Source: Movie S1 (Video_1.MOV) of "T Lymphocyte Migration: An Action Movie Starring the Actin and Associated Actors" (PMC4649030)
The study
A review of how the actin cytoskeleton and its regulators contribute to T lymphocyte motility. The authors include a recording of their own to illustrate actin imaging in a living primary T cell.

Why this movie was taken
It is the example recording, with no comparison condition. A single primary CD8+ T cell, purified from human peripheral blood, was electroporated with Dendra2-LifeAct (green), a fluorescently tagged short peptide that binds polymerised actin filaments. The cell is on a 2D surface in a collagen IV-coated Ibidi µ-Slide Chemotaxis 2D chamber, exposed to a gradient of the chemokine CXCL12 whose source is towards the top of the frame. The blue line is an overlay, not a stain: it is the track of the cell, made by pointing on its centroid at each time point. Single panel; one frame every 12 s, with the printed clock running from 12 to 288 s. Scale bar 10 µm. The microscope type and the optical plane are not stated.

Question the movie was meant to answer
How do the shape, actin distribution and position of a primary T cell change over time in a chemokine gradient?

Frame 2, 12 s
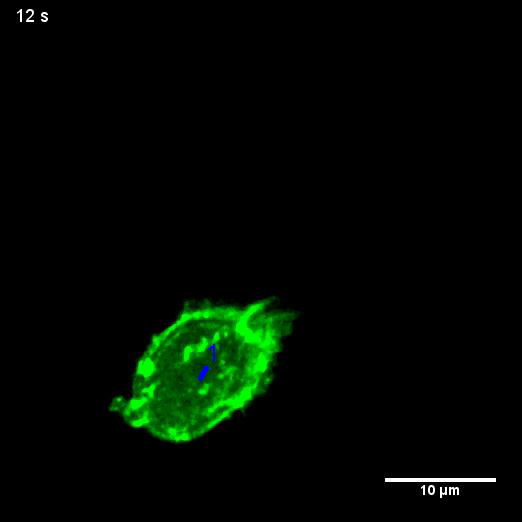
This primary human CD8+ T cell crawls by coupling actin assembly at its front to contraction and release at its back. In T cells generally, CXCL12 binds CXCR4, whose Gi signalling activates Rac and drives Arp2/3-branched actin that pushes out the leading membrane. RhoA and myosin II squeeze the rear, or uropod, while integrins provide grip, here presumably on collagen IV. Dendra2-LifeAct reports where filaments accumulate, but not how fast they turn over, and neither receptor nor myosin is labelled. With no gradient-free control, the movie can show how shape, actin and position change together, but cannot prove that CXCL12 causes the direction taken.

The cell already appears polarised: it is an oval roughly 17 µm long and 10 µm wide, about 19 µm from front tip to rear knob, its axis oblique to the gradient. LifeAct marks a continuous actin cortex, thickest at the end nearer the source, where folded, pointed sheets extend outward, probably lamellipodial ruffles. The opposite end carries dense actin clumps and a small knob, perhaps a uropod remnant or retracting membrane. Actin patches also dot the cell body; without a known optical plane, they could be surface folds, adhesive contacts or internal structures. The track has barely begun, so front and rear remain inferences from shape.

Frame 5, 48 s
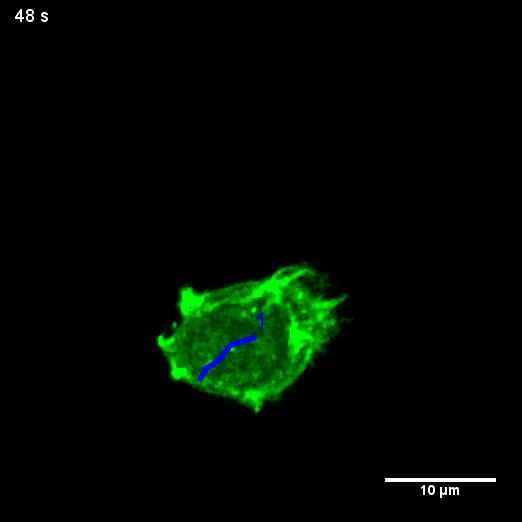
The cell is now clearly translocating, which confirms the front and rear inferred from shape: its centroid moves about 5 µm in 36 s, or 8 to 9 µm/min, typical of fast amoeboid T-cell crawling. Both ends advance by similar amounts, so protrusion and retraction stay coupled and the cell keeps roughly the same length. The path climbs the gradient but runs more across it than along it, and the last step is the flattest.

At the front, LifeAct-rich folds rearrange between frames, and a pointed tip gives way to a broad fan of ruffles and spikes, probably Rac- and Arp2/3-driven sheets assembling and folding back. The rear knob is drawn in, leaving a blunt back with actin clumps at its corners and scalloped membrane between them. Myosin-driven contraction pulling against lingering adhesions would give this shape, though neither is labelled. The central actin patches come and go, so they may be transient or shifting through focus.

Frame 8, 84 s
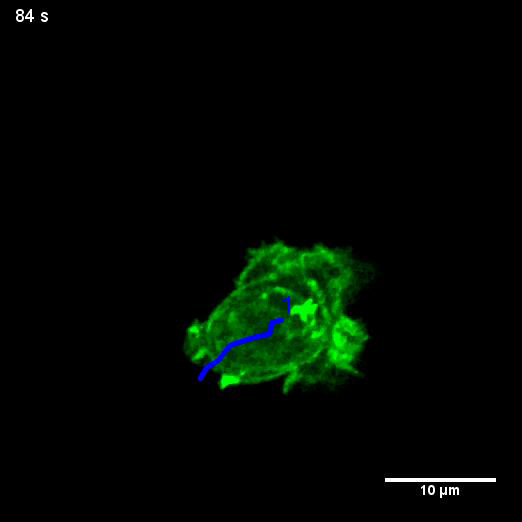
The cell now puts more of its effort into exploring than advancing: its centroid moves only about 3 µm in 36 s, near 5 µm/min, while its front widens and divides. LifeAct-rich membrane first bulges on the source-facing side, then shoots out as a spiky projection beside a second lobe. By 84 s the spikes have given way to a broad, ruffled sheet toward the source, with a compact, actin-dense lobe beside it. Two fronts probably compete for Rac and Arp2/3 activity, a common way for amoeboid cells to steer. The brief step up the gradient fits the source-facing protrusion, but the next step flattens again, so neither lobe has clearly won.

The rear clears its corner clumps early, yet advances mostly in the last step, ending as a narrow knob behind a constriction. This looks like a uropod re-forming, perhaps squeezed by myosin II. Dense patches behind the front appear and vanish within 12–24 s, favouring transient folds or contacts over stable structures, although focus could contribute.

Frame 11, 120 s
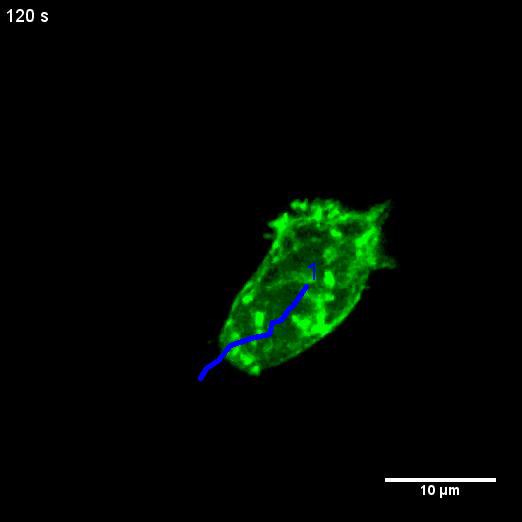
The cell drops one of its competing fronts and turns up the gradient. By 96 s a broad, thin sheet extends from the front corner nearer the source, while the competing side has become a lobe pointing away from it, tipped by a small knob. By 108 s that lobe has been withdrawn and the flank is smooth, leaving a large LifeAct-dense patch just inside, perhaps folded membrane or collapsed actin network, which fragments by 120 s. A second thin lobe also rises toward the source at 108 s, and by 120 s the two make one broad front. Rac activity has probably concentrated at this side, with contraction suppressing the loser, though one uncontrolled turn cannot show that CXCL12 chose the winner.

The centroid moves nearly 4 µm, now more along the gradient than across it, but unevenly. Between 96 and 108 s the cell stretches from about 19 to 21 µm, because its front extends while the rear keeps a splayed, actin-rich corner that has barely moved, probably still adherent; its centre gains at most 1 µm. By 120 s that corner has let go, the rear is rounded, and the centroid advances about 2 µm: release seems to limit speed here. The elongated cell now leads with a ruffled, spiky front.

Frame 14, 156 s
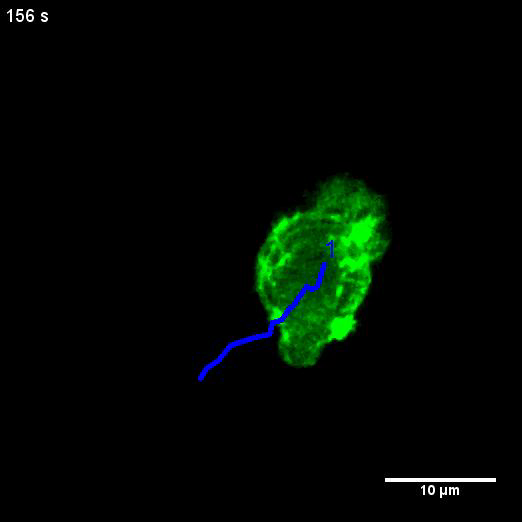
The cell begins a new steering contest: it first explores across the gradient, then abandons that front for one toward the source. By 132 s the ruffles along the source-facing edge have flattened and a spiky sheet pushes sideways. By 144 s this sheet is a broad fan crossed by curved LifeAct bands, perhaps membrane folds or contracting actin arcs, with a dense ridge along its inner side. By 156 s the fan is withdrawn, leaving bright clumps, probably collapsed actin network, and a thin, spike-free sheet extends up the gradient.

The centroid creeps only about 1 µm by 144 s, then moves about 2 µm almost straight toward the source as the rear swings forward into a rounded knob behind a constriction. Thus a sideways front without rear advance again yields little travel. The dense flank actin, regathered from its fragments, stays nearly fixed between 132 and 144 s while nearby actin rearranges, then shifts about 2 µm sideways with the swinging rear and ends up beside the constriction. It may mark an adhesion, but the sideways shift fits contracted cortex as well.

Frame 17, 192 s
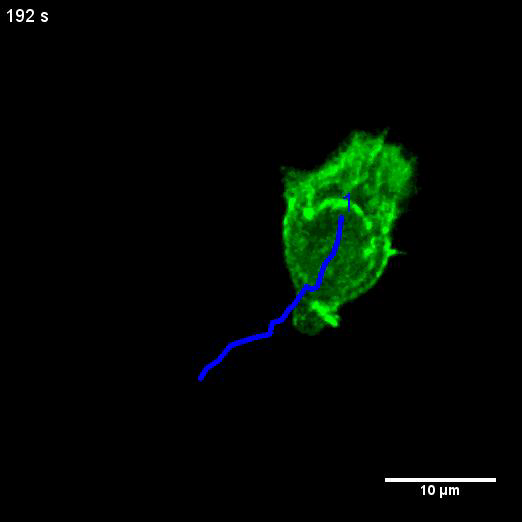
The cell now commits to one front and travels steadily toward the source: its centroid moves about 4.5 µm in 36 s, near 7.5 µm/min, with each step more aligned to the gradient. The source-facing sheet widens by 168 s. By 180 s a dense LifeAct band lies behind its margin, and by 192 s it is a long, ribbed and ruffled front. The flank clumps disperse and leave only short spikes, so no rival front matures.

At 192 s a separate actin arc caps the dim, rounded cell body, possibly contractile bundles or folded cortex pressed against the nucleus, which is unlabelled. The flank patch beside the rear constriction shrinks to a small tag by 168 s as the rear advances, consistent with adhesion release. Dense actin then reappears at the neck and becomes a bar across it, perhaps contracted cortex.

The rear's steps shrink from about 1.6 to 0.5 µm per frame while the front keeps extending, so the cell lengthens from about 18 to 20 µm. The hand-marked track speeds up slightly, but the centre of the cell's outline slows from nearly 2 µm to 1.2–1.4 µm per frame. Rear release may therefore still limit how fast the body travels, even though protrusion continues without it.

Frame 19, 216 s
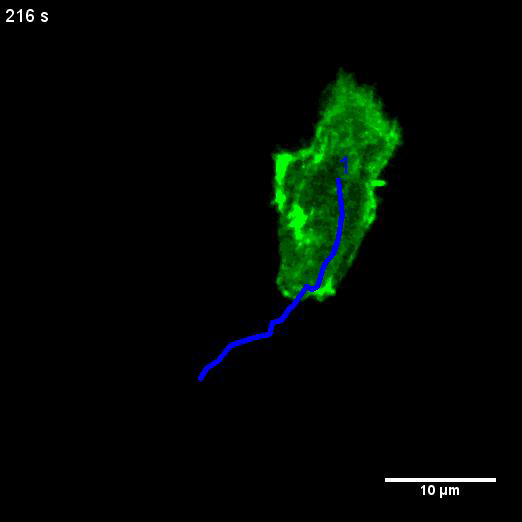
The cell resolves another side-front challenge within 24 s and surges toward the source. By 204 s a smooth, rounded sheet pushes out ahead, while one flank throws out a spiky, looped projection. By 216 s that rival is reduced to a short peg, and the source-facing sheet has become a long, ragged-edged tongue. Rac and Arp2/3 activity has probably concentrated there. Dense LifeAct builds along the opposite shoulder and just behind it, perhaps collapsed ruffles or contracting cortex.

The front advances about 5 µm but the rear only about 3 µm, stretching the cell from roughly 20 to 22 µm and again showing protrusion outrunning retraction. The hand-marked track stands still until 204 s and then jumps about 3 µm, whereas the centre of the cell's outline moves about 1 µm and then 2.3 µm, so the surge is real but exaggerated by the track.

The rear knob and its constriction merge into a blunt back. The neck's actin bar compacts, then shrinks as the rear advances, consistent with release. The arc over the cell body is gone by 204 s, favouring a transient fold or contraction over a lasting nuclear cap.

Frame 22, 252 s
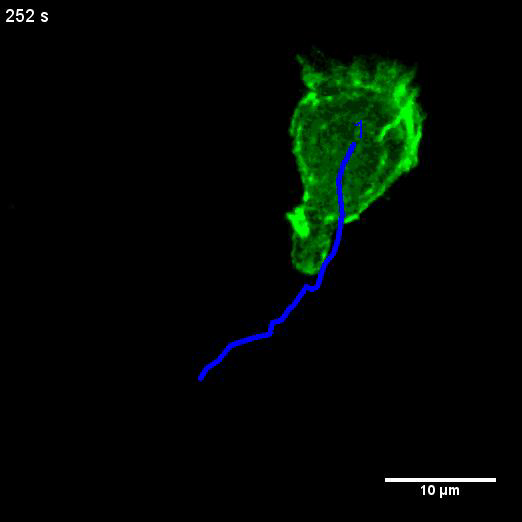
The cell consolidates its front and rebuilds a uropod, becoming the "hand-mirror" T cell: a broad body ahead of a narrow tail. By 228 s the dense shoulder has been pulled in and the flank smoothed, supporting a retracting, contracting cortex there, and the cell is at its longest, a strap about 23 µm from tip to tail. The tongue broadens, but its leading edge stalls or partly falls back by 240 s as LifeAct thickens along the flank facing away from the shoulder. By 252 s a ragged, ribbed sheet extends toward the source ahead of a fresh transverse arc, like that at 192 s, so such arcs probably form repeatedly where protrusion meets the cell body.

The rear barely moves until 228 s, then advances about 2 µm while narrowing, perhaps as myosin II squeezes contents forward, and the cell shortens to about 21 µm. A dense flank patch ends at the new neck, having stayed within about 2 µm of one place as the cell passed; this repeat of the 156 s pattern fits a lingering adhesion, though contracted cortex remains possible. The centroid moves about 3.5 µm. The hand-marked track pauses between 228 and 240 s, but the cell does not: the centre of its outline still moves over 1 µm as the rear catches up.

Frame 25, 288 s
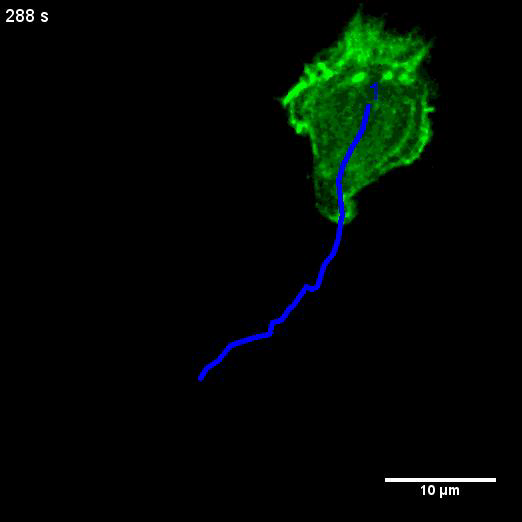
The cell again broadens its front, then narrows it to one protrusion toward the source as the rear catches up. The dense flank patch at the neck is gone by 264 s and the rear advances more than 1 µm, as expected if an adhesion released, although relaxing cortex remains possible. The long tail shortens into a tapered rear with a small knob, so the uropod was transient.

By 276 s ruffles spread over both shoulders and the leading edge, and the cell covers its largest area. By 288 s one shoulder has collapsed into a dense actin bar, the other is rounded with concentric arcs, and a spiky tongue extends upgradient ahead of a row of LifeAct clumps, perhaps fragments of an arc or folded ruffles. Over these 36 s the rear gains about 4.5 µm and the front about 4 µm, so retraction now slightly outpaces protrusion. In the last step both ends advance about 1.7 µm; the marked centroid gains about 2 µm, but the centre of the outline gains nearer 1.3 µm as the shoulders draw in.

Overall, the cell travels about 29 µm net along a 32 µm path, mostly upgradient after its early, more sideways course. Repeated side-front loss fits chemotactic steering, but one uncontrolled cell cannot prove it.

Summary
This human CD8+ T cell moves by repeatedly building actin-rich fronts, keeping one and pulling its rear after it. In T cells generally, CXCL12 acts through CXCR4 to promote Rac- and Arp2/3-driven protrusion, while myosin II contracts the rear; only actin filaments are reported here. At 12 s the cell is a polarised oval about 17 µm long (19 µm with its rear knob), and by 48 s it is clearly crawling. Its front divides by 72–84 s, and the lobe pointing away from the source is withdrawn by 108 s. A sideways fan at 144 s collapses by 156 s, and a flank projection at 204 s is a peg by 216 s. After each contest the source-facing sheet grows; the cell stretches from about 18 µm at 156 s to a peak of 23 µm from tip to tail at 228 s. The rear then catches up: a narrow uropod forms by 252 s and shortens by 288 s, when the cell is about 20 µm long. The centroid travels about 29 µm net along 32 µm, averaging roughly 7 µm/min along the path.

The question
The movie answers the descriptive question clearly for this one cell. Its shape changes from an oval (12 s) through a divided front (84 s) and a long tongue (216 s) to a hand-mirror (252 s) and a broad, tapered form (288 s). LifeAct marks the cortex, ruffles, arcs and short-lived dense patches, rearranging within 12–24 s. The track runs more across than up the gradient until 84 s, then mostly upgradient, most steeply between 156 and 216 s. Its apparent standstills at 192–204 and 228–240 s come from the hand marking, since the cell's outline keeps advancing. The movie answers only partly how the gradient matters: the turn fits chemotaxis, but without a gradient-free control, random persistence remains possible. Actin turnover and force are not measured.

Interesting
1. Competing fronts collapse within 12–24 s, often leaving dense LifeAct clumps (108, 156 s). Local contraction may eliminate losing fronts, or ruffles may simply fold; in one model of amoeboid cells, protrusions compete for a finite actin pool until one wins (PMC12088397). The collapse is clear; its mechanism is uncertain. Image Rac and myosin II activity together, inhibit ROCK, and compare uniform CXCL12.

2. Dense flank patches stay within about 2 µm of one place while the cell passes, ending beside the rear constriction (156, 252 s), then shrink or vanish as the rear advances. They may be adhesions that help shape the uropod, or contracted cortex. Confidence is moderate for the pattern, low for adhesion. Use TIRF with tagged talin or active-integrin reporters, and vary the coating or block integrins.

3. Transverse actin arcs recur behind the source-facing front (192 s, and 252–264 s), with a row of clumps there at 288 s. They could be contractile bundles linking protrusion to body advance, membrane folds, or the edge of the thicker cell body seen through the front. Confidence in recurrence is moderate, in function low. Co-image myosin II, membrane and nucleus in fast 3D, then inhibit formins or myosin.

